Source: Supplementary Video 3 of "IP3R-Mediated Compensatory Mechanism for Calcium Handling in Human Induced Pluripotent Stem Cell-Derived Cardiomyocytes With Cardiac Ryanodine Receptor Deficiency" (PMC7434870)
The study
The authors use CRISPR/Cas9 to knock out RYR2, the cardiac ryanodine receptor (a calcium release channel of the sarcoplasmic reticulum), in human induced pluripotent stem cells (iPSCs). They turn knockout and control iPSCs into cardiomyocytes and compare their differentiation, survival, calcium handling and electrical activity.

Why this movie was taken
It is the unedited control; two companion movies show the knockout lines A3 and A5. iPSCs grown as a monolayer were directed to cardiomyocytes by modulating WNT signalling (CHIR99021, then IWP2) and filmed at day 20 of differentiation. The control lines come from two healthy donors (iWTD2.1 and iBM76.1); which one is shown is not stated. Single panel, apparently transmitted light, with no fluorescent marker described; the tints do not report any molecule. No drug or electrical stimulation is mentioned for this movie. Frame interval, playback speed and scale are not given, and no clock or scale bar is visible in the frames seen. The file was matched by its number.

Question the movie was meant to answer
What movement, if any, do the control cells show at day 20, where in the field, and with what timing?

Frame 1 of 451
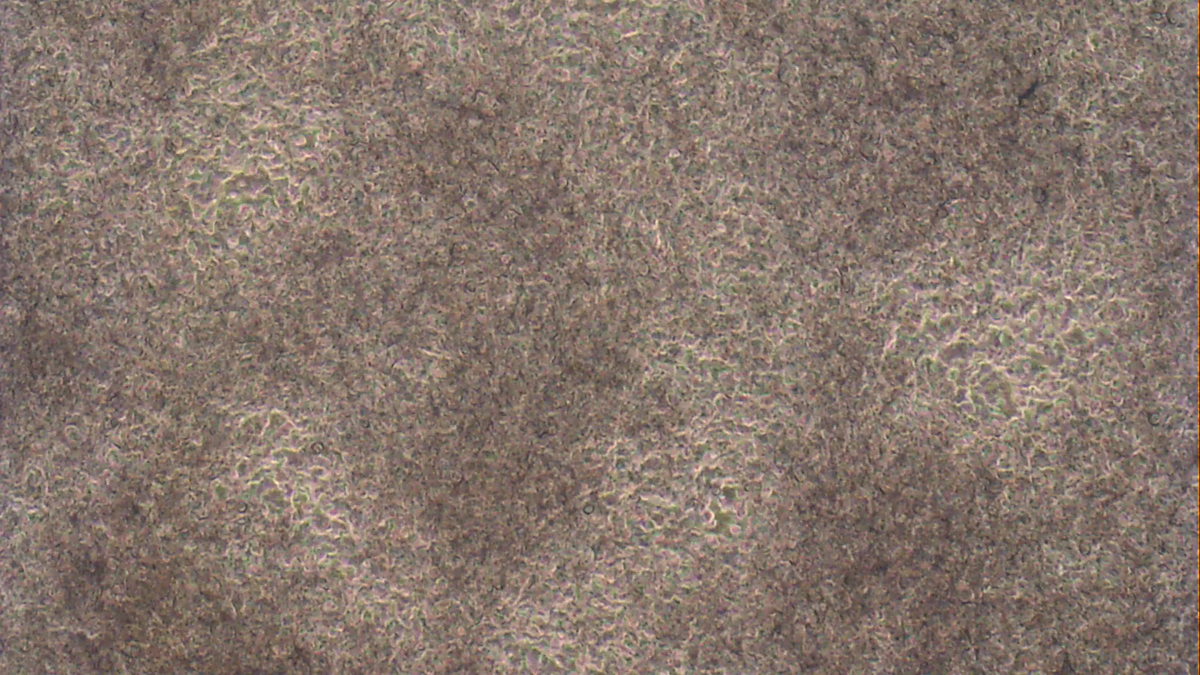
These iPSC-derived cells, 20 days after WNT activation and then inhibition steered them toward heart muscle, have grown into a confluent sheet. It packs the whole field without gaps. Darker, finely textured regions are probably thicker, multilayered tissue that scatters more light, while paler islands, where bright-edged cell outlines stand out, are probably thinner or differently packed. Contrast here comes from refraction, so it cannot tell cardiomyocytes from the non-muscle cells such cultures usually also contain.

In cardiomyocytes of this kind, known from other work, spontaneous depolarisation opens L-type calcium channels. The entering calcium triggers RYR2 to release more from the sarcoplasmic reticulum, and calcium binding to troponin lets myosin pull on actin. SERCA and the sodium-calcium exchanger then clear the calcium and the cell relaxes. Gap junctions pass the depolarisation between neighbours, so a well-coupled sheet can beat together without stimulation.

These control cells should have intact RYR2, so their movement sets the reference for the knockout lines, showing whether they beat, how regularly, and how widely. A single frame cannot show whether the sheet is resting or contracting. What it establishes is a continuous tissue in which contraction, if it occurs, should appear as brief, reversible displacement of this texture.

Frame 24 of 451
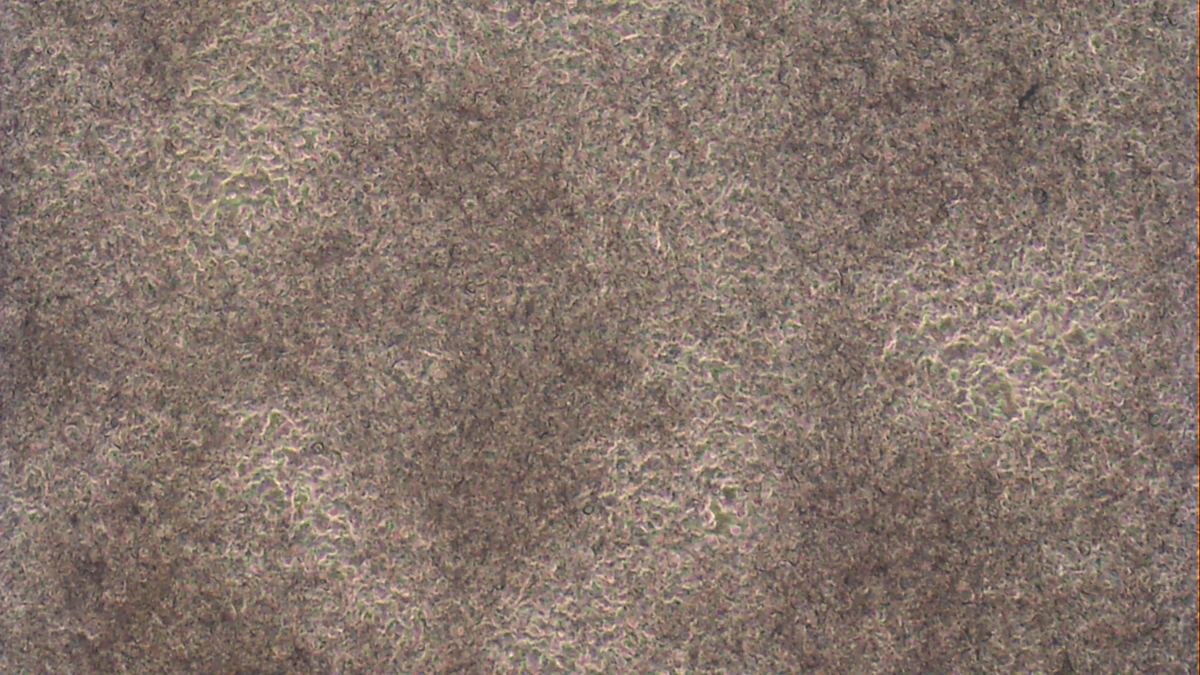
The sheet finishes relaxing and then rests. At frame 1 nearly all the tissue lies slightly away from its resting place, and over the next few frames it slides back toward the pale island below the central strand. The movement is tiny, less than a thousandth of the field width for most of the tissue, and is largely over by frame 5. By about 16 the cells are still and they stay so to 24. A decaying slide shared across the sheet fits the tail of a contraction that began before filming, with attachments and neighbouring cells drawing the tissue back to its resting shape.

In cells like these, other work shows, SERCA and the sodium-calcium exchanger lower cytosolic calcium so that myosin lets go of actin. The quiet stretch that follows is then probably diastole, in which pacemaker currents may be slowly depolarising some cells. No onset has been recorded yet, and the frame interval is unknown, so neither beat rate nor resting time in seconds can be given. The stretch does provide a resting shape against which later displacement can be judged.

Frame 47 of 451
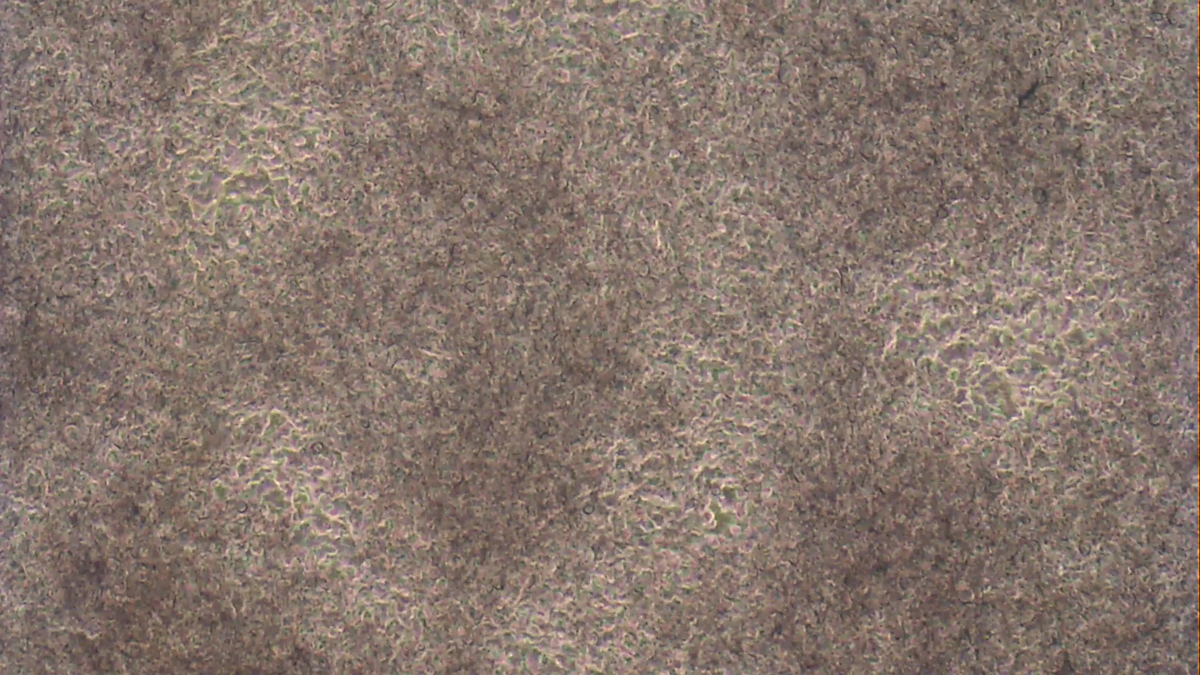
The sheet beats, making its first complete contraction on film. It is still until about frame 27, starts to move at 28, and by 32 almost the whole field has been pulled toward the pale island below the central strand, by about a quarter of one percent of the field width. It then swings back, passes its resting position near 35, and is drawn the other way until about 43. There the strand reads as longer, finer streaks and an arc of cell outlines stands out beside it. By 47 most of the offset is gone.

Such a fast start after complete rest fits an action potential opening L-type channels, with RYR2 amplifying the calcium entry and myosin shortening many coupled cells, although calcium is not seen. A single shortening followed by recoil would only return the tissue to rest. The swing past rest suggests that different parts of the sheet win the pull at different times, probably including tissue outside the field. Some of the cells moving here may be carried passively.

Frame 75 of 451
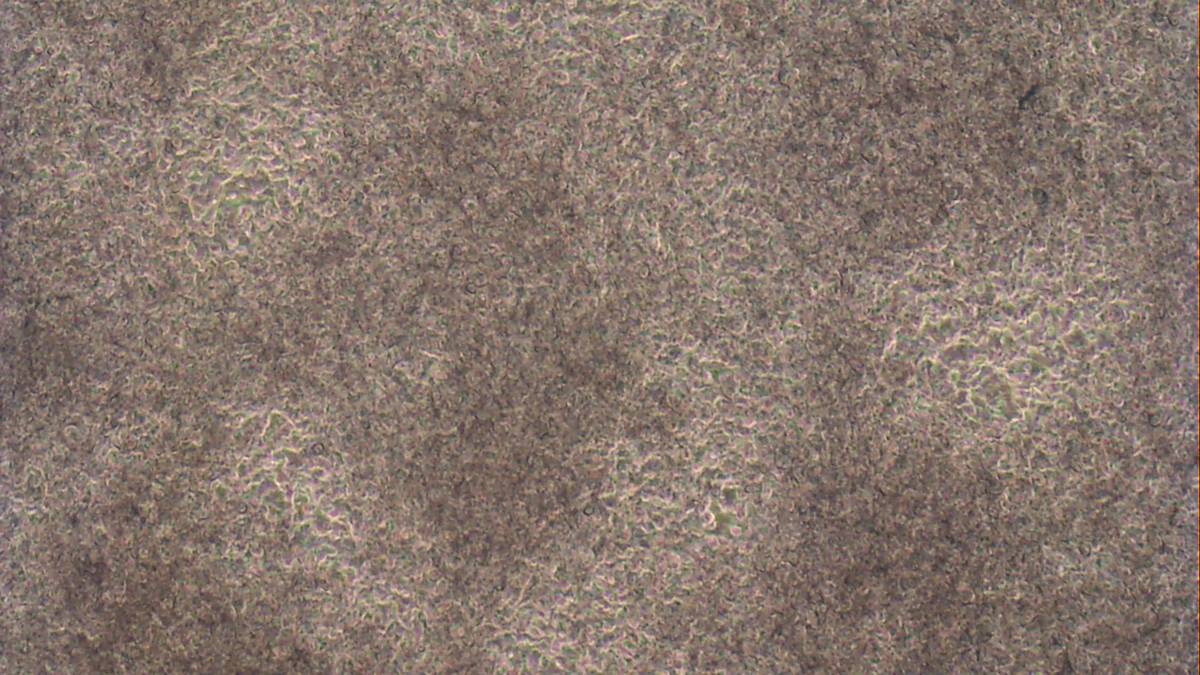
The sheet settles from its contraction, rests, and starts another at the very end. The small offset left at 47 shrinks away by about 60, in a slow tail while most cells already look still. The strand, the dense tissue and the pale islands then hold one shape until 73. At 74 the whole field steps again toward the pale island below the strand, by about a twentieth of one percent of the field width, and holds there at 75.

The long tail is what viscous, attached tissue should show as calcium is cleared and the last myosin heads detach. The exact return to the earlier shape says the strain was elastic, with no lasting slippage of cells. The new step has the same direction as the start of the previous beat and comes 46 frames after it. Its spread over all regions at once fits excitation reaching coupled cells nearly together, or one contracting area dragging the rest through the connected sheet; the two cannot be told apart yet.

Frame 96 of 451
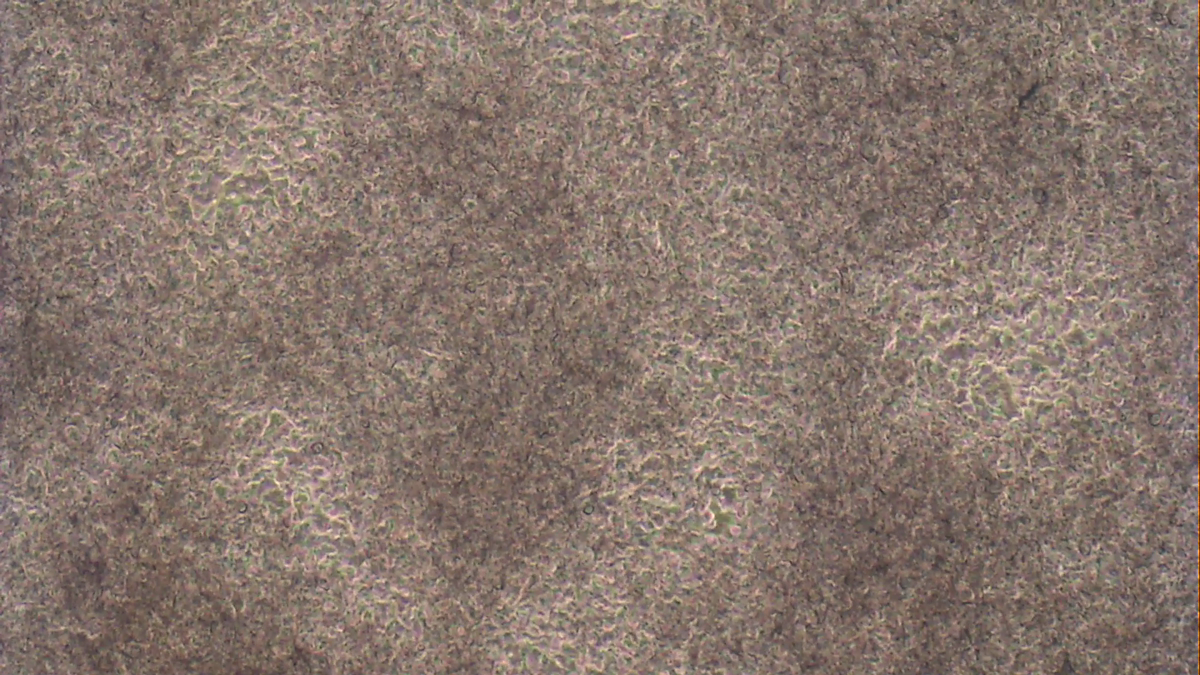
The sheet carries out a full second contraction and has almost relaxed by the end. From the first step at 74 the tissue reaches its furthest pull, toward the pale island below the strand, at about 78. It swings back through rest near 81, moves furthest the opposite way around 87, and returns close to its resting shape by 96. The redrawn strand and neighbouring outlines belong to that opposite swing.

The first pull is uneven, so this is not a shift of the dish. Cells along the strand and down through the pale island below it crowd together, by up to about one percent in area, while tissue on the far side of the dense region is stretched. Crowded regions probably contain cardiomyocytes that are shortening, although cells can also be squeezed passively. Stretched regions are probably being pulled by stronger or earlier neighbours.

The pull peaks within about 4 frames, whereas the return takes roughly four times as long. That asymmetry fits calcium release through L-type channels and RYR2 that is faster than its removal, though the swing past rest makes it an imperfect readout.

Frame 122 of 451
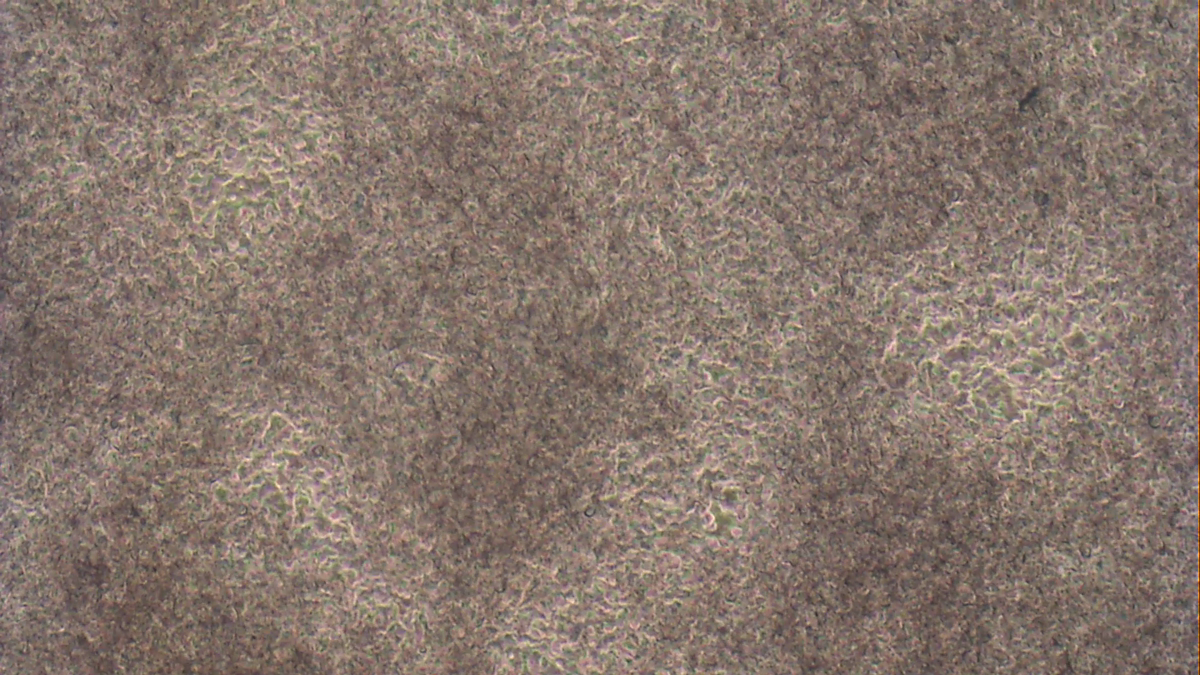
The sheet settles and rests until about frame 119, then begins its third contraction. At 120 the whole field takes a small step toward the pale island below the central strand, and by 122 the pull has grown more than threefold, to nearly a fifth of one percent of the field width. The strand and the cells around it move with it. Fine texture in the dense tissue softens at the same time, and dark, rounded cells become distinct there and beside the large pale island.

An action potential has probably just crossed the field, so calcium entry and RYR2 release have switched on myosin in many coupled cardiomyocytes. The altered texture adds something beyond sideways travel: shortening cells probably thicken or tilt, which changes how they refract light. Focus alone would not produce a shared, directed displacement.

The onset comes 46 frames after the last one, equal to the spacing before it. Two equal intervals suggest a regular pacemaker, with the tissue returning to full rest between beats rather than contracting continuously.

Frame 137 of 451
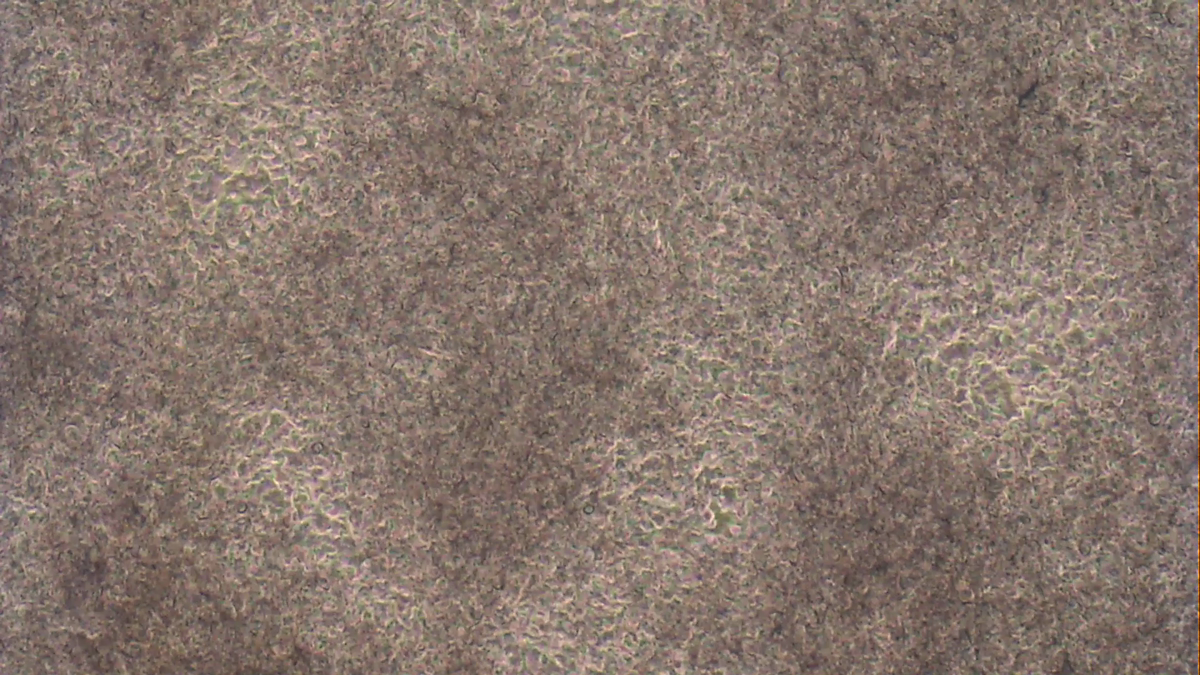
The sheet reaches the peak of its third contraction, reverses, and is relaxing by the end. The pull toward the pale island below the central strand is greatest at 123 to 124. The tissue then swings back through its resting position near 127 and is displaced the other way, most strongly at about 131 to 135. By 137 less than half of that second displacement remains. The strand takes part fully, moving first one way and then further the other, and lengthening as it does.

During the second swing the tissue below the strand and much of the field is stretched, and the field as a whole widens slightly. The shortening cells that cause it therefore probably lie partly outside the view, while cells here are relaxing or being stretched. As SERCA and the sodium-calcium exchanger remove calcium, fewer myosin heads resist that pull.

A dark, rounded cell at the near edge of the large pale island is distinct during the first pull and fades as the tissue settles, so cells probably also change height or tilt. The visible return is therefore more than simple relaxation.

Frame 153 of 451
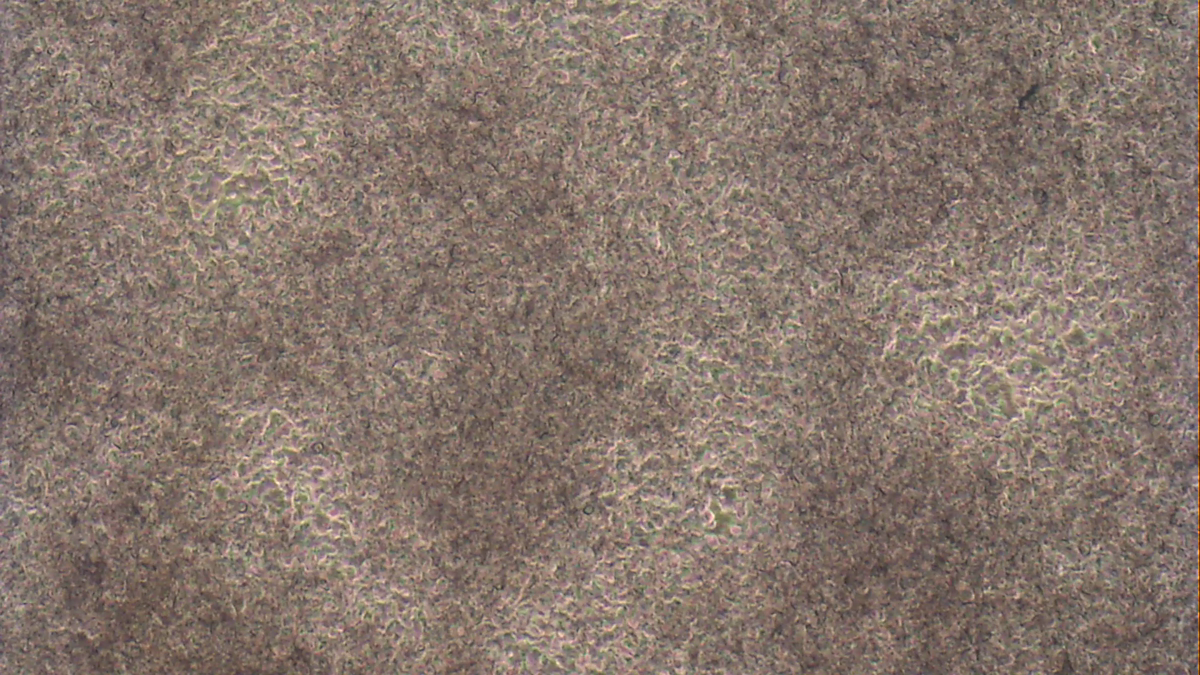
The sheet completes its third relaxation and rests. The small displacement left at 137 halves by about 139, is close to zero by the mid-140s, and cannot be measured by 153. The strand, the dense tissue and the pale islands are back in the shape they held before the contraction, and nothing moves a second time.

This is diastole in mechanical terms. SERCA has probably reloaded the sarcoplasmic reticulum while the sodium-calcium exchanger removes the calcium that entered, leaving too little for myosin to hold the tissue under visible strain. The slow end of the return may reflect the last calcium being cleared, or simply the viscous drag of an attached cell layer, and movement alone cannot separate them.

From the first step at 120 to rest, the mechanical beat lasts about 23 to 25 frames. Pacemaker currents may already be depolarising some cells, but this produces no visible movement.

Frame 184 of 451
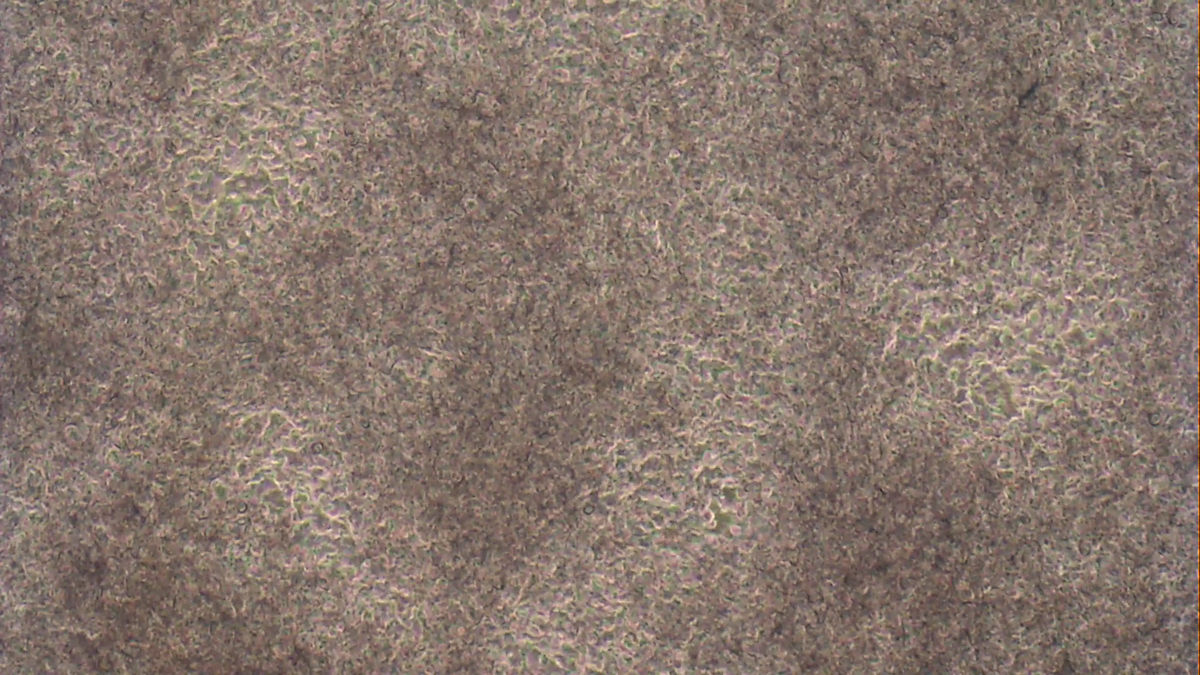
The sheet rests until about frame 163 and then makes a fourth contraction, which has nearly relaxed by 184. A slight step at 164 grows quickly to the furthest pull, toward the pale island below the strand, at 167 to 168. The tissue passes back through rest near 172, is displaced the opposite way around 178, and retains only a small offset at 184. The strand, the border of the neighbouring pale island and the fine texture all move or change with this cycle.

The same sequence of directions and nearly the same distances recur, so the same groups of cells probably contract in the same order. That is expected when one dominant pacemaker site drives a fixed network of coupled cardiomyocytes held by fixed attachments, although movement alone cannot locate the pacemaker.

The interval from the previous onset is again about 45 frames. The sheet also returns to one resting shape, so calcium, probably released in part through RYR2, is being cleared well enough for full mechanical relaxation between beats.

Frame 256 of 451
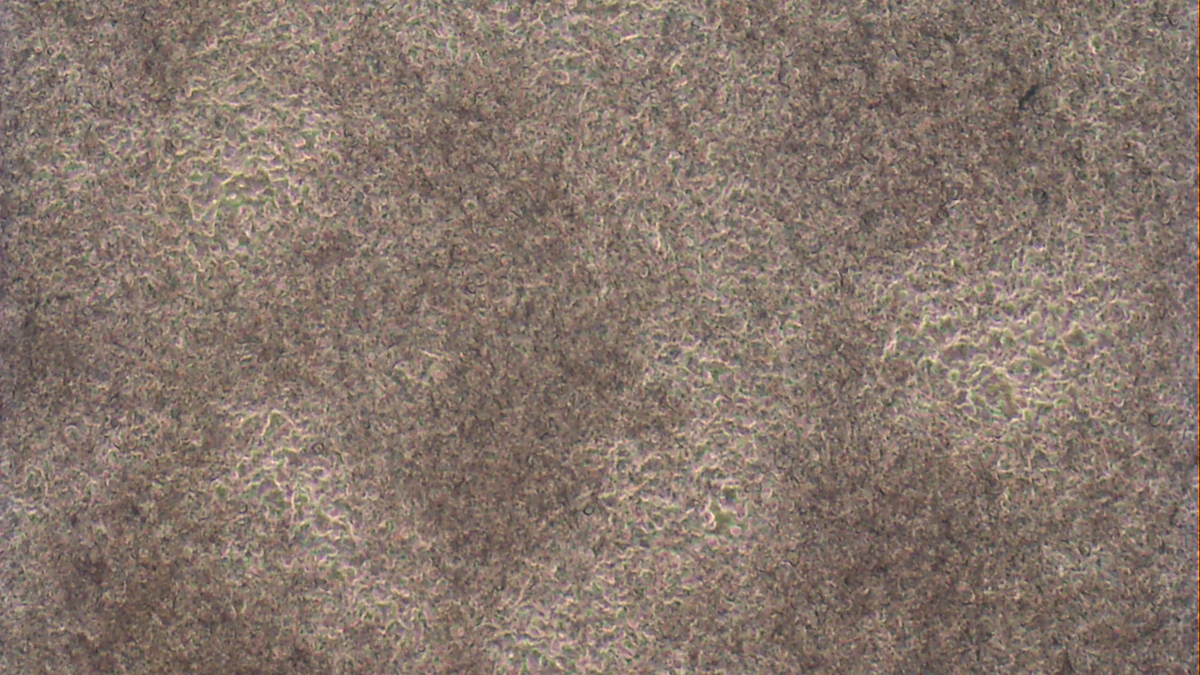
The sheet settles by about 190, beats once more, rests, and is starting its next beat at the end. The fifth contraction begins at 210, pulls the tissue furthest toward the pale island below the strand at 213 to 214, reverses through rest at about 218, and displaces it furthest the other way near 224. The altered outlines beside the strand at 221 belong to this second swing. The tissue is nearly still by 234 and holds its resting shape until 255. At 256 it steps again in the initial direction.

The likely basis is one calcium rise per beat, triggered by L-type entry and amplified by RYR2, that shortens coupled cells before the calcium is cleared. Each beat reaches almost the same displacement and returns to the same rest, so the strain is elastic and the contraction shows no obvious weakening.

Onsets have now come 44 to 46 frames apart six times over. Spontaneous, regular beating explains this together with the directed, uneven displacement; focus change or video compression does not. The rate in seconds remains unknown.

